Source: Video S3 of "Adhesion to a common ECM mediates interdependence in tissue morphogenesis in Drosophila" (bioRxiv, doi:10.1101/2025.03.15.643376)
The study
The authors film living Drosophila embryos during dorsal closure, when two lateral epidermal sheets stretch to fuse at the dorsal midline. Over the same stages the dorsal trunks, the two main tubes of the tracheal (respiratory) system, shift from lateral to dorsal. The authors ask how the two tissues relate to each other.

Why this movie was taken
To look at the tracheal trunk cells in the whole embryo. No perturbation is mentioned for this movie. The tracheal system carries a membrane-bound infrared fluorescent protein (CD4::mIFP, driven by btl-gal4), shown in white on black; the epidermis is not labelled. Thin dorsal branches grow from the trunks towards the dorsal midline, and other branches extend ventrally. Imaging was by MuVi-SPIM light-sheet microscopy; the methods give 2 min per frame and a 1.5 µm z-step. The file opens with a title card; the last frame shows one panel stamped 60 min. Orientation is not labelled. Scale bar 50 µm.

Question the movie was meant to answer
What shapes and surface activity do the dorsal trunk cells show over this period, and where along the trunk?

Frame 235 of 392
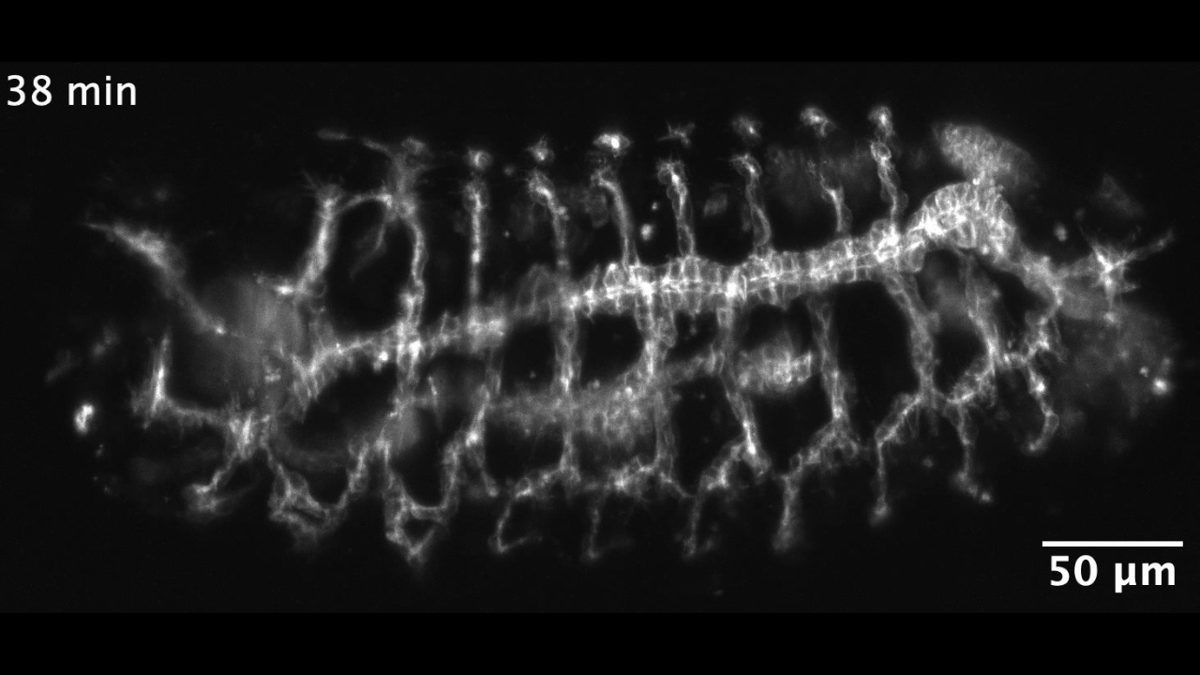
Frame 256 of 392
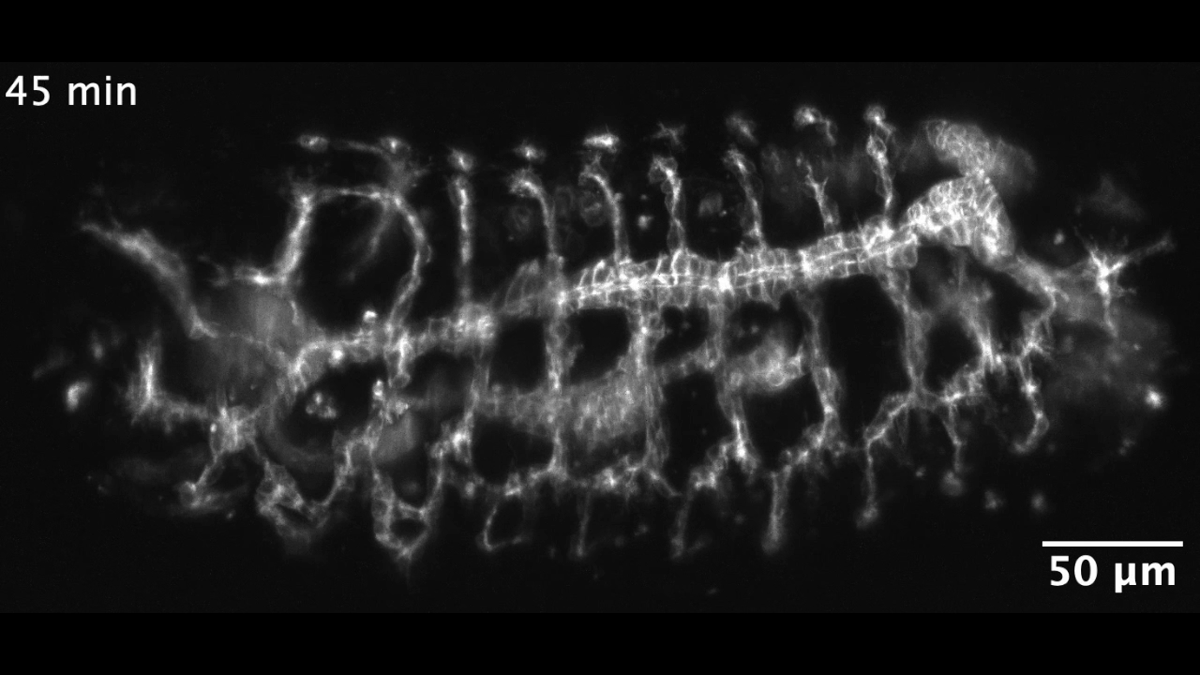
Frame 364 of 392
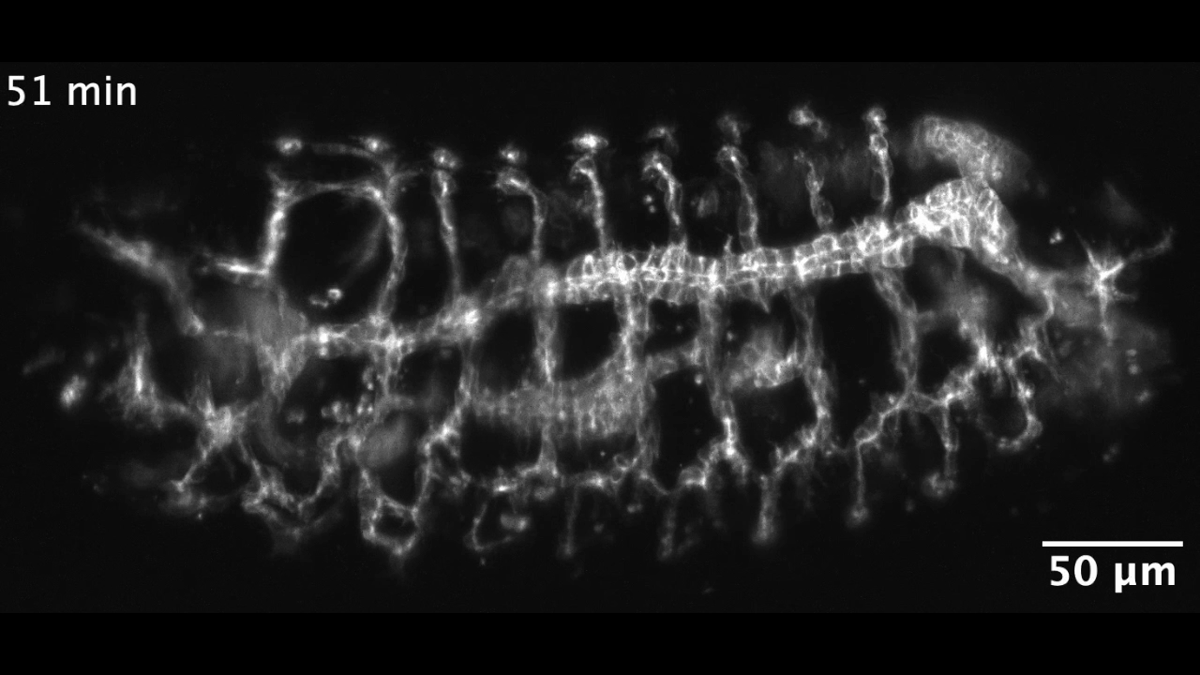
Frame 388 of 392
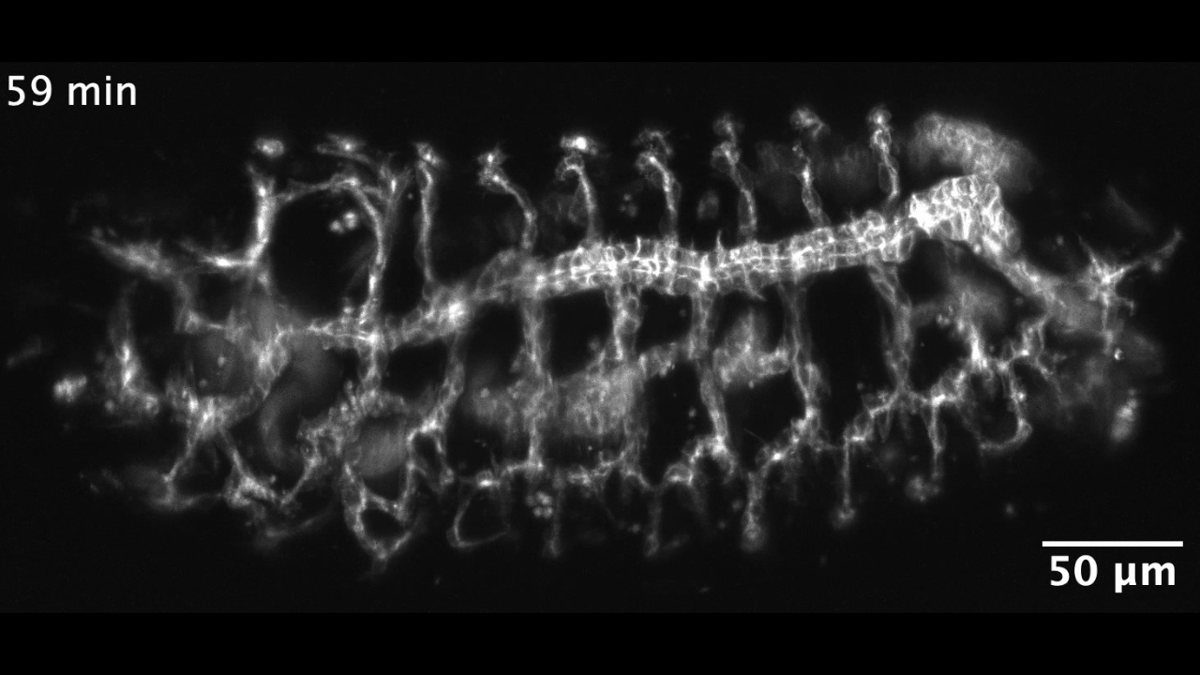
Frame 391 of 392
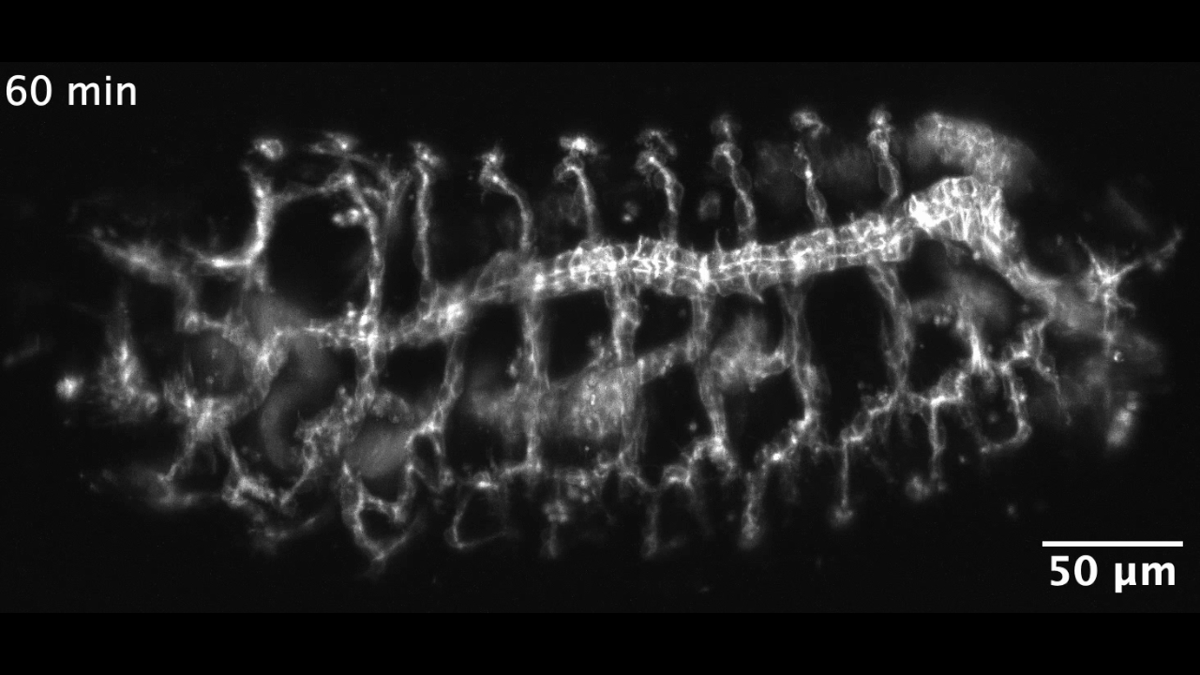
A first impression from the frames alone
Dorsal trunk cells, not only branch tip cells, grow lasting protrusions, in a limited stretch of trunk. Seen: from about 46 min the dorsal cell tops in the middle segments become ragged and pointed, and a thin spike near one branch base persists to 60 min while moving with the trunk. The stretch between the last marked site and the posterior bend keeps a smooth, brick-like outline. Established: protrusive activity in this organ is usually assigned to branch tip cells, and trunk cells are described as a cohesive tube. Inference: a subset of trunk cells near branch bases may probe or anchor to the overlying tissue, coupling the tube to the closing epidermis. Local FGF or adhesion sites could set the position.

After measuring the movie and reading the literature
One lasting spike on airway trunk cells
In this film of one fly embryo, one of the four main-airway intervals measured grows a long thin spike that lasts about 15 minutes, a behaviour the authors already report, and the spikes are not clearly limited to the middle of the tube.

The dorsal trunk is the main airway of the fly embryo. The first reader saw lasting spikes on trunk cells, confined to a middle stretch, and proposed that they anchor the tube to the closing skin. The anchoring idea cannot be tested here: the movie is a single-channel projection of one embryo, with no skin or tendon label.

One spike is real and lasting. Of four inter-branch intervals measured, one holds a spike of at least 1.8 um at 8-9 of 10 time points from 42-51 min and 9 of 9 from 52-60 min, at three thresholds; it stands 3.6-7.2 um tall from 46 min. It begins as a bent or forked filopodium on the flank of a dorsal branch base, so a branch-base cell is not fully excluded. The gap to that branch base then widens to 10.8 um. By eye the spike keeps its distance to a trunk landmark from 47 min, although it drifts 7 px in straightened coordinates. Frames 272-363 are a frozen image.

The wider claims are weaker. Raggedness in several segments is not supported by the counts: branches 1-2 score 1/9 late against 4/15 earlier at threshold 60. Contrast also rises over time. One posterior interval is smooth (0/9), but the next grows a thin filopodium (7/9, 5/9 and 1/9 time points at thresholds 50, 60 and 70). The authors' figure of this embryo puts an arrowhead in that stretch. The limit is therefore not established, nor is it firmly refuted.

A ventral-pointing corner was missed by the reader. Its tip deepens from 11 to about 16 um, but the neighbouring cell surface deepens too, so a bulging cell with a tethered corner is likelier than a growing protrusion.

By eye, protrusions also appear in Videos S4, S5 and S6, the last without dorsal branches.

The source paper states the core finding: a subset of trunk cells forms stable protrusions near each dorsal branch base, at muscle attachment sites. It adds EM filopodia, recoil after laser cuts and a coupling model, and disfavours FGF as the cue. The journal version, PMC13260368, keeps the claim and is the nearest known result. My searches found no earlier report, and two other tracheal papers returned none in the passages read. Nothing is left as established new biology.

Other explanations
1. Branch-base cell rather than trunk cell: the spike starts on the branch-base flank, and no 3D view can exclude this. Against: the gap to the branch base widens to 10.8 um; S6 has protrusions without dorsal branches. 20%.
2. Projection overlap or sharper focus late in the film: contrast rises in all thirds. About 40% as a contributor to ragged cell tops; 5% for the 5 um spike.
3. Retraction fibre or tethered corner: not excluded. Against for the dorsal spike, which begins as a forked filopodium on the leading side, 15%. Favoured for the ventral point, about 70%, because the neighbouring cell surface bulges with it.
4. Local FGF sets position: untested here; the paper disfavours it because trunk cells lack SRF and pERK. 10%.
5. A true posterior-free zone: the posterior filopodium and the fifth arrowhead in Fig 3A' speak against it; loss of that filopodium at threshold 70 speaks for it. 20%.

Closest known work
PMC13260368 (passages opened): EMBO Rep 2026 version of the source paper and the nearest known result. Same: stable trunk-cell protrusions, protruding cells, link to the epidermis. Differs: it says evenly distributed, the finding says a limited stretch; my measurements do not establish the limit. Left as new: nothing established, only a single unmarked ventral point of doubtful nature.
PMC7729023 (passages opened): filopodia in dorsal branch tip cells; no trunk protrusions in the passages returned.
PMC5028017 (passages opened): dorsal trunk cells migrate and fuse; no protrusions in the passages returned.
PMC6127725 (not opened; abstract opening only): muscle filopodia at tendon cells are reduced by integrin signalling; different cell type.

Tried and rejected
A counter of narrow peaks per third was contaminated by branch pieces (posterior 1.5 per time point even early) and was replaced by the tallest spike outside branch lanes. The ventral window tracker was unstable; tip depth against both flanks was used, and the anterior flank weakened the ventral reading. The 'branch base moves away from a fixed spike' reading was dropped to 'the gap widens'. Blobs drifting past the trunk cause one-row streaks in kymographs. The asterisks lie at branch bases, not on the tall spike, and were not used as evidence. Saturation is 0.28-0.46% of pixels over the whole frame.

